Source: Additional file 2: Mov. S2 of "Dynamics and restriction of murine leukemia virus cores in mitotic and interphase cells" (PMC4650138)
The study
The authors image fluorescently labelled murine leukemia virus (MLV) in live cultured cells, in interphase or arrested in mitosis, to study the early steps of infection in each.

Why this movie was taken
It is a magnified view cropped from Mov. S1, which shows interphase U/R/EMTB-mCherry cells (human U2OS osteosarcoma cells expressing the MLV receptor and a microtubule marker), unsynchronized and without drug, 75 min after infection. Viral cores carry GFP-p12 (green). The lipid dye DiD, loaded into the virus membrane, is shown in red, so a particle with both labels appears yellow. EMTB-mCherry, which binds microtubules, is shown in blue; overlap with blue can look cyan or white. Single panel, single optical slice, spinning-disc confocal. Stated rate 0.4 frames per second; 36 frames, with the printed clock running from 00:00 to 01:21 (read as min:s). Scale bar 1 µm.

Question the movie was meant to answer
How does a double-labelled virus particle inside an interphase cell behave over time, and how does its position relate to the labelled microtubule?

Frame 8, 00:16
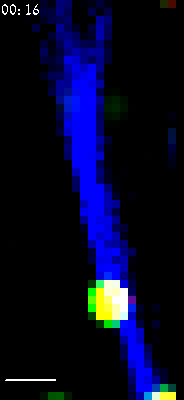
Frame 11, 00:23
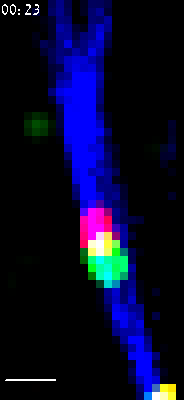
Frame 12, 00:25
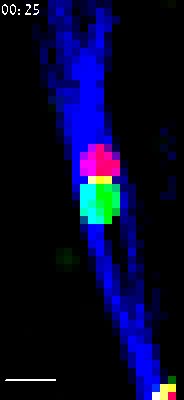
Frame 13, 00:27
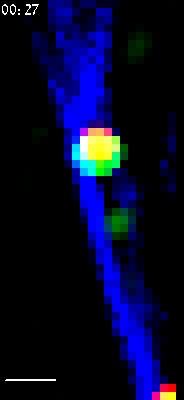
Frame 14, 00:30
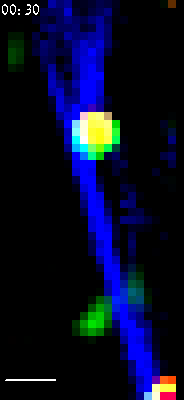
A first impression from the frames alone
A second microtubule strand peels off the bundle around the particle's run, starting ahead of it, and merges back when the particle reaches the fork. Seen: the EMTB track looks single early on. A faint shoulder widens it on one side from about 00:16 to 00:20, ahead of the virus particle. By 00:25 a clear gap separates two strands behind the particle. At 00:32 the faint strand bows out by roughly half a micrometre, running from near the particle to near the second particle. The main strand looks thinner while the two are apart, and by 00:34-00:37 the track is again single and thicker. Inference: the cargo, or motors bridging two filaments, may wedge or pull the bundle apart, or compressive load may buckle one microtubule. The particle brakes (00:27-00:30) while the gap is wide. A strand moving independently through the focal plane would look similar. The notes record the two strands, but not that splitting begins ahead of the cargo and reverses when the cargo reaches the fork.

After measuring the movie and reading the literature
Microtubule bundle briefly splits behind a moving virus
During one of four fast runs of a virus-carrying particle, a strand stood apart from the microtubule bundle behind it for about ten seconds and then closed again; the other three runs showed no such split, so whether the particle causes it is untested.

The tests that would show cause are missing. Matched cargo-free bundles, z-stacks and unsaturated data are not available here, and the control that could be made came out against a general cargo effect: of four fast runs by the same particle on this bundle, one is accompanied by a split. Two of the others are in this movie (frames 7-8 and 28-29; 0-2 gap rows); the third, in the parent movie at S1 frame 45, was judged by eye. The split run was the longest, so the shorter runs are an imperfect control.

What is seen is clear. From frame 11 to 15 (00:23-00:32) a second strand stands to the right of the main bundle, resolved in 7, 18, 12, 14 and 22 rows, against almost none in frames 1-9 and none in frame 16. The centres lie about 0.55-0.7 µm apart. The main strand narrows from about 3.5-4 to 2.2-2.5 pixels while the other is out, and recovers on closing. That favours material leaving the bundle over an unrelated filament entering the slice, though summed signal also drops and blue is saturated. The field does not drift and sharpness is steady.

The claim that splitting begins ahead of the cargo at 00:16 fails: frames 8-9 are at baseline, and frame 10's widening is little more than frame 1 shows without a run. Instead, the top of the opening tends to lie near the particle as the gap trails behind it. This rests on five monotonic points and fails at the strictest threshold.

Other measurements also weigh against a cargo cause. Short gaps occur in frames 19-28 while the particle is nearly still; the fork notch deepens during the split; and a side strand lower down grows and recedes in S1 frames 14-20 with no cargo seen on it. I therefore put coincidental rearrangement of a slack bundle ahead of cargo-assisted opening, about 50% to 30%. The automated searches for further cases failed or were confounded, and say nothing about frequency.

The paper uses this movie to show particles moving along microtubules; the text read and Fig. 1, Fig. S4 and MOESM7 do not report the split. The nearest opened paper, PMC5482975, infers that vesicles may push microtubules apart at tight crossings. What is left as new is one filmed opening of a parallel bundle in one cell, with its cause untested.

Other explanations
1. Cargo-assisted opening (motors bridging two strands, or cargo bulk), about 30%. For: onset, apex and closure match this run, which was also the longest (about 24 px, frames 10-15; the other measured runs were 8-9 px), so shorter runs are not a perfect control. Against: 3 of 4 runs without a split; apex match fails at the strictest threshold.
2. Unrelated filament passing through the single optical slice, about 15%. For: a persistent neighbour lies a few px to the right; summed blue falls to about 2.8-3.2 from 3.4-3.7 while open, as if some material left focus or was hidden by saturation. Against: the main strand thins in the same frames.
3. Display or deconvolution artefact, <5%. For: saturated blue; Methods state deconvolution for analysed movies. Against: five consecutive frames, one side only, flat global measures.
4. Compressive buckling of one filament: a possible mechanism within the best explanation or rival 1; untestable in saturated pixels.
5. Braking caused by the gap: untested; the particle slows in frames 13-15 but is also nearing the fork.

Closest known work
Nearest: PMC5482975 (opened, passages). Live-cell and super-resolution study of vesicles pausing at microtubule intersections; lists pushing the two microtubules apart as a way past and infers it for vesicles that did not reposition. Same: endosomal cargo, track separation. Different: crossings, separation inferred. Left as new: one filmed opening of a parallel bundle during a run, cause untested.
PMC4790857 (opened, passages): microtubule bends form by transport of contour against pinning points, a possible cargo-independent route to bowing.
PMC3069964 (opened, passages): perpendicular motion of melanosomes and lateral microtubule displacement; no bundle opening in the passages read.
PMC13015778 (not opened, abstract): proposed co-migration of cargo and moving microtubules.

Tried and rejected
Automated hole/side-strand search in S1 and S6: 16 and 1 side-strand candidates, 0 holes; the known split was not recovered as a hole, so neither the counts nor the absence are used. S1 gap metric: confounded by the neighbouring filament. S1 automated tracking: locked onto the stationary second particle, discarded. Early lead from 00:16: rejected. Drift or global focus jump: rejected. Late bundle widening in S1 (5 to 7 px, frames 1-100): real in the saturated display, but a width change and not a resolved split. Leftward shift of the bundle by about 0.5 px from frame 27 and left-flank rise in frames 29-34: the shift begins before the frame 28-29 run, so it is not evidence that the run moved the bundle. Correction to my first version: S1 frames 30-31 are this movie's frames 28-29, not an additional run. Not run (call budget used): a permutation of run times against gap times, and matched cargo-free bundles in unsaturated data.

